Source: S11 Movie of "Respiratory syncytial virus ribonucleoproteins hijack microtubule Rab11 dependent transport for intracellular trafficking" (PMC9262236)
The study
The authors made a recombinant RSV that expresses a GFP-tagged nucleoprotein (GFP-N) alongside the normal N, filmed and tracked viral ribonucleoproteins (RNPs) in living infected cells, and tested which cell components affect their movement.

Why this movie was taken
It is the Rab11a siRNA condition of a knockdown experiment; S10 Movie is the non-targeting control. Rab11a is a small GTPase that marks recycling endosomes. A549 cells were treated with siRNA for 48 h, infected with RSV-GFP-N, and imaged live 18-20 h after infection. (The caption wording is garbled, "non targeting SiRNA targeting Rab11a", but its title says Rab11a silencing.) Single panel. Green is GFP-N; the paper says it marks small cytoplasmic dots taken to be RNPs, inclusion bodies (viral factories) and viral filaments. Rab11a itself is not labelled. Spinning-disk confocal, maximum projection of 2 planes, one frame every 0.15 s, printed clock 0.00 to 59.85 s. Scale bar 5 µm.

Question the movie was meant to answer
How do the GFP-N-labelled dots behave over one minute in an infected cell treated with siRNA against Rab11a?

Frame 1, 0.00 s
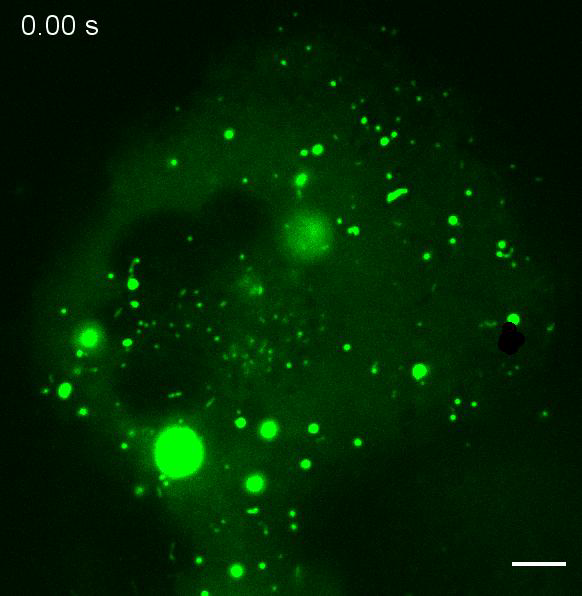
This A549 epithelial cell is well into RSV infection and has already sorted its nucleoprotein into several pools. N coats the viral RNA, and the resulting RNPs are the templates the polymerase copies. In other work, N and the phosphoprotein P condense into liquid-like inclusion bodies where viral RNA is made, and new RNPs must then reach the plasma membrane to be built into filaments.

Here GFP-N fills round inclusion bodies ranging from under 1 µm to nearly 5 µm across, the largest lying beside a dark area that is probably nucleus. The roundness fits droplets shaped by surface tension. Dimmer GFP-N spreads through the cytoplasm, and many small dots, the presumed RNPs, are scattered out to the cell margin, with a loose cluster of faint ones near the dark areas. A few short rods could be viral filaments, paired dots, or dots blurred by movement.

An RNP is too large to cross crowded cytoplasm quickly by diffusion, so carriage on Rab11a recycling endosomes, which motors pull along microtubules, is a plausible route; influenza RNPs use Rab11a this way. The siRNA tests that dependence. Knockdown cannot be seen here, and dots near the margin may have arrived before filming, so only their movement will be informative.

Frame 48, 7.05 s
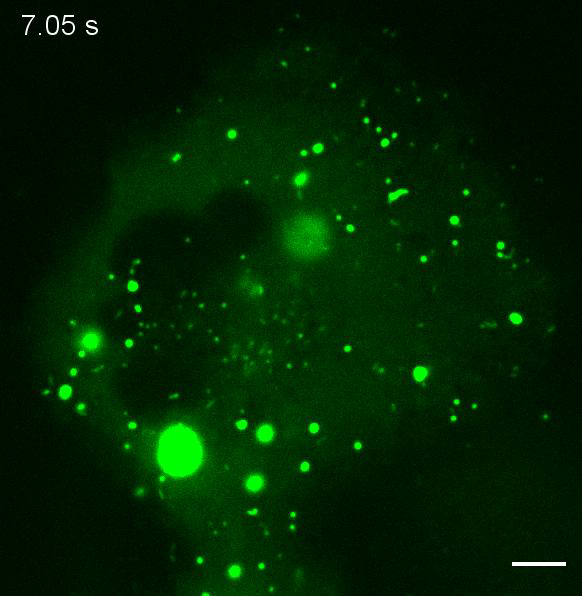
The presumed RNPs in this siRNA-treated cell mostly jitter in place, with no clear long-range transport. Over 7 s about nine in ten dots, including those in the perinuclear cluster, end within half a micrometre of where they began, as expected if crowded cytoplasm confines them or they are tethered. A modest exception is a dot near the cell margin, which drifts inward about 1.3 µm, averaging 0.2 µm/s, slow for a sustained motor run on a microtubule. Two faint dots move faster but only briefly. One, beside a hazy inclusion body near the margin, travels about 1.3 µm, mostly between 3 and 4.5 s, and settles beside a short row of GFP-N. Another, deep in the cytoplasm, shifts about 1.3 µm in 1.2 s from 3 s and then stalls. Short motor engagements or local jostling could cause either.

A further dot near the margin merely sharpens during the first second, so it has probably risen into the imaged planes. Inclusion bodies are mobile too: a mid-sized one shifts about half a micrometre, probably nudged by cytoplasm or cytoskeleton. Several rods persist in place, so motion blur no longer explains them. Restricted movement fits lost Rab11a transport, but only comparison with the control can show that.

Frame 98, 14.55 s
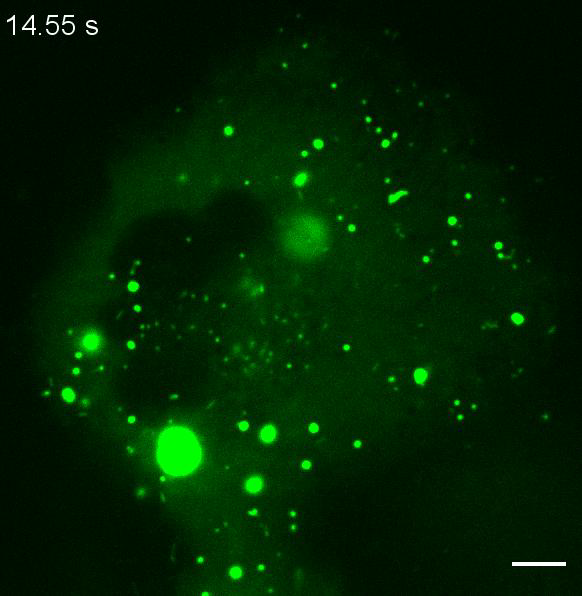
One presumed RNP in this siRNA-treated cell now makes a short, fast move while most others remain confined. The dot, in the cytoplasm above the nuclear region, barely moves until about 9.6 s. It then jumps roughly 1.3 µm toward the nuclear region within about 1.2 s, near 1 µm/s, before slowing and dimming, with a total displacement of about 2 µm. That stop-and-go pattern and speed suggest a brief motor-driven run on a microtubule, though a local push from moving cytoplasm cannot be excluded. If the knockdown worked, residual Rab11a or another carrier could explain it.

The perinuclear cluster still only jitters, and inclusion bodies shift by half a micrometre or less. Near the opposite cell edge, a faint rod becomes a compact dot by 10.8 s, perhaps a filament tilting end-on, while a neighbouring dot fades, probably by leaving the imaged planes. Directed motion is therefore rare here rather than absent.

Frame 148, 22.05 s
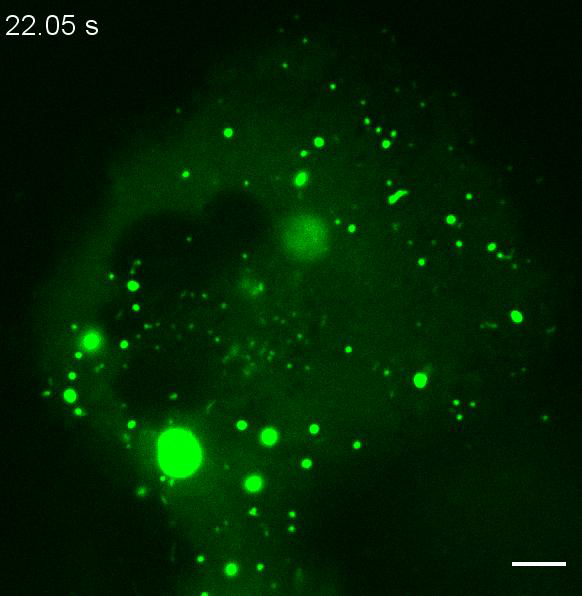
The presumed RNPs remain mostly confined, and none makes a sustained run across the cytoplasm in these 7.5 s. The largest net shifts are a little over 1 µm. Near the cell margin by the nuclear region, a blurred dot drifts about 0.8 µm by 17.1 s, sharpens, then nearly stops. A faint dot deeper in the cytoplasm moves about 1 µm within 1.2 s near 18.4 s, then comes partly back. Such back-and-forth wandering suggests tethering or cytoplasmic jostling more than long-range motor transport. The dot that made the earlier fast move is probably the one now sharp again above the nuclear region, so its dimming was likely a change of depth rather than loss of N.

Beside the largest inclusion body, a small one closes to about 1 µm from a fainter neighbour near 18 s. Both dim and return, a change of depth rather than loss of N, then separate without fusing, and the fainter one resolves into two. If these are liquid condensates, as RSV inclusion bodies are in other work, they may never have touched. The perinuclear cluster rearranges locally without dispersing, so its RNPs still show no export toward the margin.

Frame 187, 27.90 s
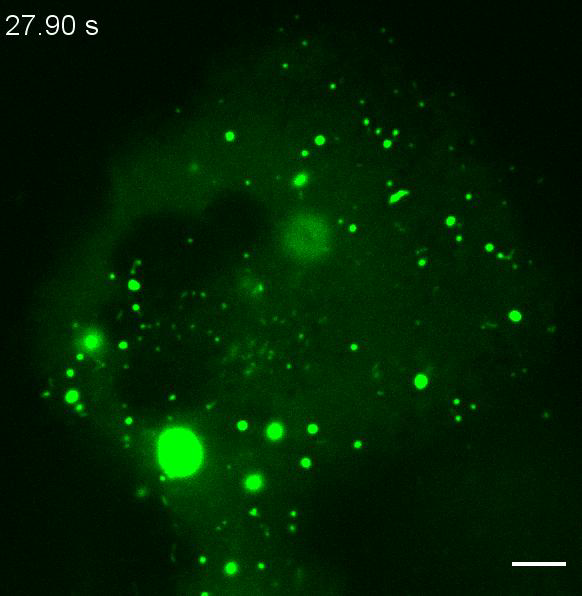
The small GFP-N dots remain confined in this siRNA-treated cell: over about 6 s none makes a long run, and the perinuclear cluster keeps its arrangement. The presumed RNP above the nuclear region, which probably made the earlier fast move, dims and blurs within about 1 s, then drifts roughly 1 µm away from the nucleus while staying diffuse. Its repeated fading is better explained by changes of depth than by loss of N, so some of its travel may be vertical and escape measurement here.

The clearest single displacement belongs to an inclusion body. A mid-sized one near the largest shifts about 0.6 µm away from it within about 1 s, then creeps toward the cell interior. Its neighbours hardly move, which argues against bulk cytoplasmic flow or whole-cell drift and suggests a local push or pull, perhaps from the cytoskeleton or a passing organelle. Such forces can thus displace even large structures without producing sustained RNP transport.

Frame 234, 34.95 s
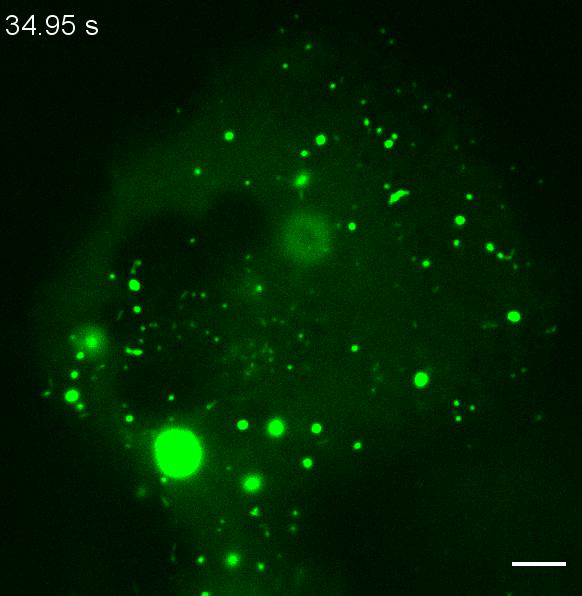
A small GFP-N dot, the size expected of a presumed RNP, makes a sustained fast run, so the siRNA-treated cell can still transport such particles. It separates from a stationary dot beside an inclusion body next to the nuclear region at about 29 s and follows a curved path of about 3.7 µm in under 3 s, near 1.3 µm/s. It fades by 32 s, probably by leaving the imaged planes. The stationary dot does not move, so a motor on a microtubule is likelier than flow. Residual Rab11a or another carrier could explain it; the run does not reach the margin.

Elsewhere a compact GFP-N structure beside the nuclear region becomes a rod within about 4 s. It looks oval by 31.5 s, then its long axis turns and extends until it is nearly 2 µm long. Its summed GFP-N rises only modestly, so existing material is probably being stretched or reoriented rather than added. A soft body pulled by the cytoskeleton, a filament tipping from end-on to flat, or two overlapping bodies separating all remain possible.

The RNP above the nuclear region sharpens again by 29.1 s, supporting changes of depth, and a small inclusion body toward the opposite margin creeps about 0.8 µm outward. The perinuclear cluster keeps jittering without exporting dots.

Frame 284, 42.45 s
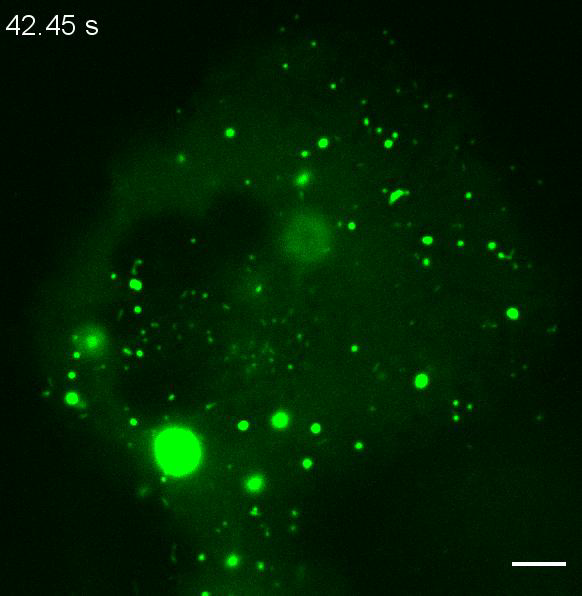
An oval GFP-N body about 0.8 µm across, probably a small inclusion body, runs about 3 µm from its place toward the margin into the cell interior. It hardly moves until about 39.3 s, then travels near 1 µm/s. Neighbouring dots shift half a micrometre or less, so bulk flow is unlikely; a microtubule motor, possibly inward-moving dynein, is plausible. Directed movement therefore extends to a structure larger than the presumed RNPs, but it moves inward, so it says little about RNP export.

The RNP above the nuclear region moves about 2 µm away from the nucleus, mostly between 36.15 and 39.6 s, and dims, another short run. The perinuclear cluster still only jitters.

The rod beside the nuclear region stretches to a little over 2 µm and thins in the middle. By 40 s it is two dots about 1.2 µm apart joined by a faint neck, and by 42 s they are separate. The two are similar in size, and together they hold about as much GFP-N as the rod did. Such necking with conserved signal favours a soft body pulled in two; two bodies that had lain one above the other could also have slid apart.

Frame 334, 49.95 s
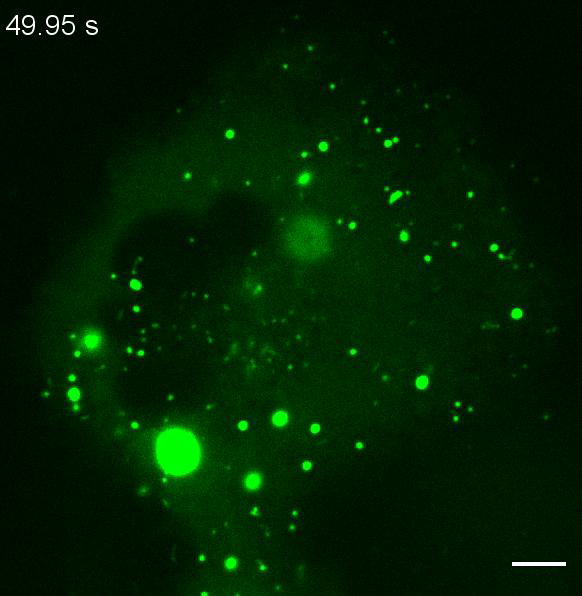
The small inclusion body that ran inward keeps going in the same general direction, then stalls, as cargo does when its motor detaches or meets an obstacle. It covers about another 2.3 µm, slowing from roughly 0.7 µm/s at first to almost nothing by 48 s, and its whole path totals about 5.5 µm. Its outline becomes teardrop-like and its long axis turns, perhaps because a soft droplet is being pulled. Most neighbours shift half a micrometre or less, and a faint dot in its wake wanders about 2 µm the opposite way, toward the margin, again arguing against bulk flow.

The presumed RNP above the nuclear region reverses, returning about 1.7 µm toward the nucleus and sharpening. Its latest outward run was therefore not progress toward export; opposing motors or recoil of a tether could explain the shuttling.

An elongated GFP-N structure toward the far margin loses its narrow tip, which is a separate small dot by about 48 s and leaves a shorter body. A piece may have pinched off, or a dot lying against the tip may have moved away.

The perinuclear cluster still rearranges only locally, with no dot seen leaving for the margin. The dots from the former rod remain about 1 µm apart, so they are now distinct structures.

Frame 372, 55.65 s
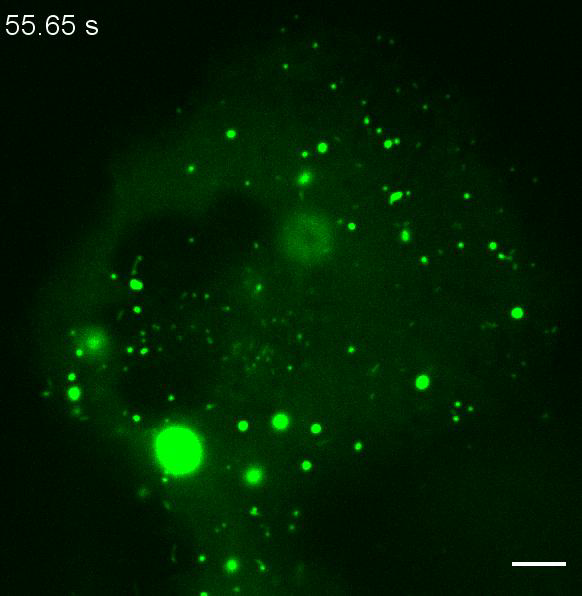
A presumed RNP appears at the edge of the largest inclusion body and runs away from it, the clearest directed run by a small dot so far. It emerges from the glare of the rim at about 51.5 s and moves nearly 3 µm along an almost straight line by 53.5 s, reaching about 1.6 µm/s. It then dims where its path meets a short stationary rod. This speed and straightness fit a motor on a microtubule. It may be a new RNP leaving its factory, or one passing above or below; the body is too bright to tell. In other work, overexpressed polymerase L draws Rab11a to the periphery of N-P condensates, and pick-up of RNPs there is proposed [PMC13456277]. With Rab11a targeted, a run like this suggests residual Rab11a or another carrier.

Most other dots stay confined. The one above the nuclear region moves about 0.7 µm away from the nucleus by 52.8 s, then nearly stops. A mid-sized inclusion body near the largest shifts about 0.7 µm inward within the last second.

The blurred perinuclear patches resolve into many separate dots, without dispersing, while several inclusion bodies become more diffuse. This happens together, so the imaged planes have probably shifted in depth. The dim, large inclusion body looks hollow, as it did near 39 s when other bodies also blurred; N-poor subcompartments are known inside RSV inclusion bodies, but defocus explains this ring at least as well.

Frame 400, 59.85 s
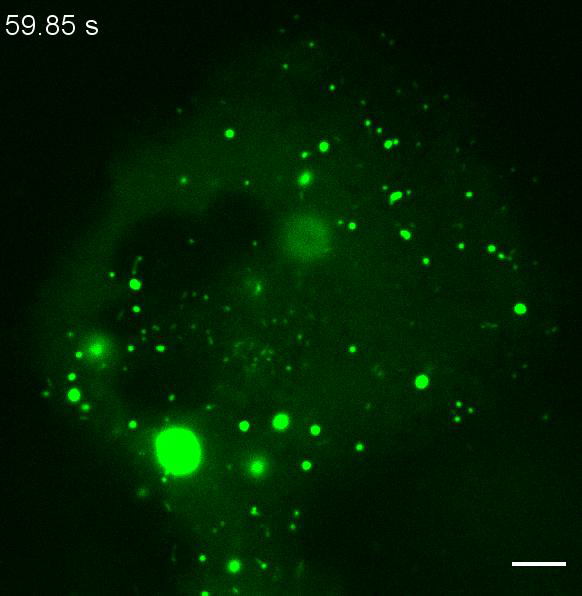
A small GFP-N structure between the dark nuclear areas makes one last short directed run. One of the pair left from the former rod, it elongates along its path, moves about 1.5 µm away from its partner, fastest (roughly 0.7 µm/s) before 57.75 s, then slows to a stop and becomes compact again. Its partner stays put, so these structures are no longer linked, and motor pulling on a soft or flexible body is plausible. It moves too slowly for blur to explain its length.

The presumed RNP above the nuclear region dims and returns about 1.3 µm toward the nucleus after 57.75 s, continuing its shuttling. A mid-sized inclusion body moves about 1.4 µm inward and then recoils about half a micrometre, as if elastically held; it blurs on the way, so part of its excursion is in depth. The large body's hollow centre only partly refills as it brightens, in keeping with a changing depth rather than a lasting subcompartment.

Over the minute, most presumed RNPs stayed confined and the perinuclear cluster exported none visibly, but brief runs persisted, including at least two by RNP-sized dots. That fits reduced rather than abolished transport, though attributing it to Rab11a requires the control.

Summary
RSV packs its genome in nucleoprotein, and the resulting RNPs must travel from their sites of synthesis to the plasma membrane. In other work, inclusion bodies are liquid-like sites of viral RNA synthesis. In this A549 cell, GFP-N marks inclusion bodies up to about 5 µm across, and many small dots, the presumed RNPs.

In each interval of the minute about nine in ten dots ended within half a micrometre of where they began, and the perinuclear cluster rearranged without visible export. Brief directed moves interrupted this. A dot above the nuclear region jumped at about 1 µm/s near 10 s, then shuttled, ending close to its 14.55 s position. Two RNP-sized dots ran farther: one left the side of a stationary dot and covered about 3.7 µm from 29 to 32 s, and one appeared at the rim of the largest inclusion body and ran nearly 3 µm from 51.5 to 53.5 s. From 39.3 to about 48 s, a small oval body, probably an inclusion body, ran about 5.5 µm inward and stalled. A compact structure beside the nuclear region stretched into a rod by 34.95 s and was two dots by 42 s, one of which moved away near 57 s. Neighbours hardly moved, so motors or local cytoskeletal forces are likelier causes than bulk flow.

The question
In this siRNA-treated cell, GFP-N dots are mostly confined for the whole minute, with rare, short, fast runs and none seen to reach the margin. Nearly unchanged dot positions at 0.00, 14.55, 34.95 and 59.85 s show the confinement; the runs at 29-32 s and 51.5-53.5 s show the exceptions among small dots.

The movie describes the behaviour clearly and, set beside the control, supports reduced transport. In S10, straight runs of at least 1.3 µm within 1.2 s are about three times as frequent per tracked dot-second, and several trace long lines. The same group's later paper says lowering Rab11a abolished directed RNP movement [PMC13456277]; here it looks reduced, not abolished. Knockdown is not visible, this is one cell against one control cell with more and denser inclusion bodies, and dots leaving the two imaged planes are lost.

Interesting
1. A small dot appears at the edge of the largest inclusion body and runs straight away at up to about 1.6 µm/s (51.5 to 53.5 s). The run is certain; whether the RNP came out of the body or passed over it is not. Shorter exposures that do not saturate the body, fast volumes and a Rab11a label would show its origin and carrier.

2. A compact structure stretches, necks and becomes two dots of similar size that end nearly 3 µm apart (28 to 59.85 s), with its summed GFP-N roughly conserved. An elongated structure toward the far margin likewise loses a small tip by about 48 s. Soft bodies may be pulled apart, though overlapping structures could have separated. The separations are certain; division is probable for the first and open for the second. Fast volumetric imaging alongside labelled P would help decide.

3. A probable small inclusion body runs inward and stalls (39.3 to 48 s). Whole bodies may ride microtubules, perhaps with dynein. Directed movement is fairly certain; the motor is a guess. Label microtubules, then add nocodazole or inhibit dynein.

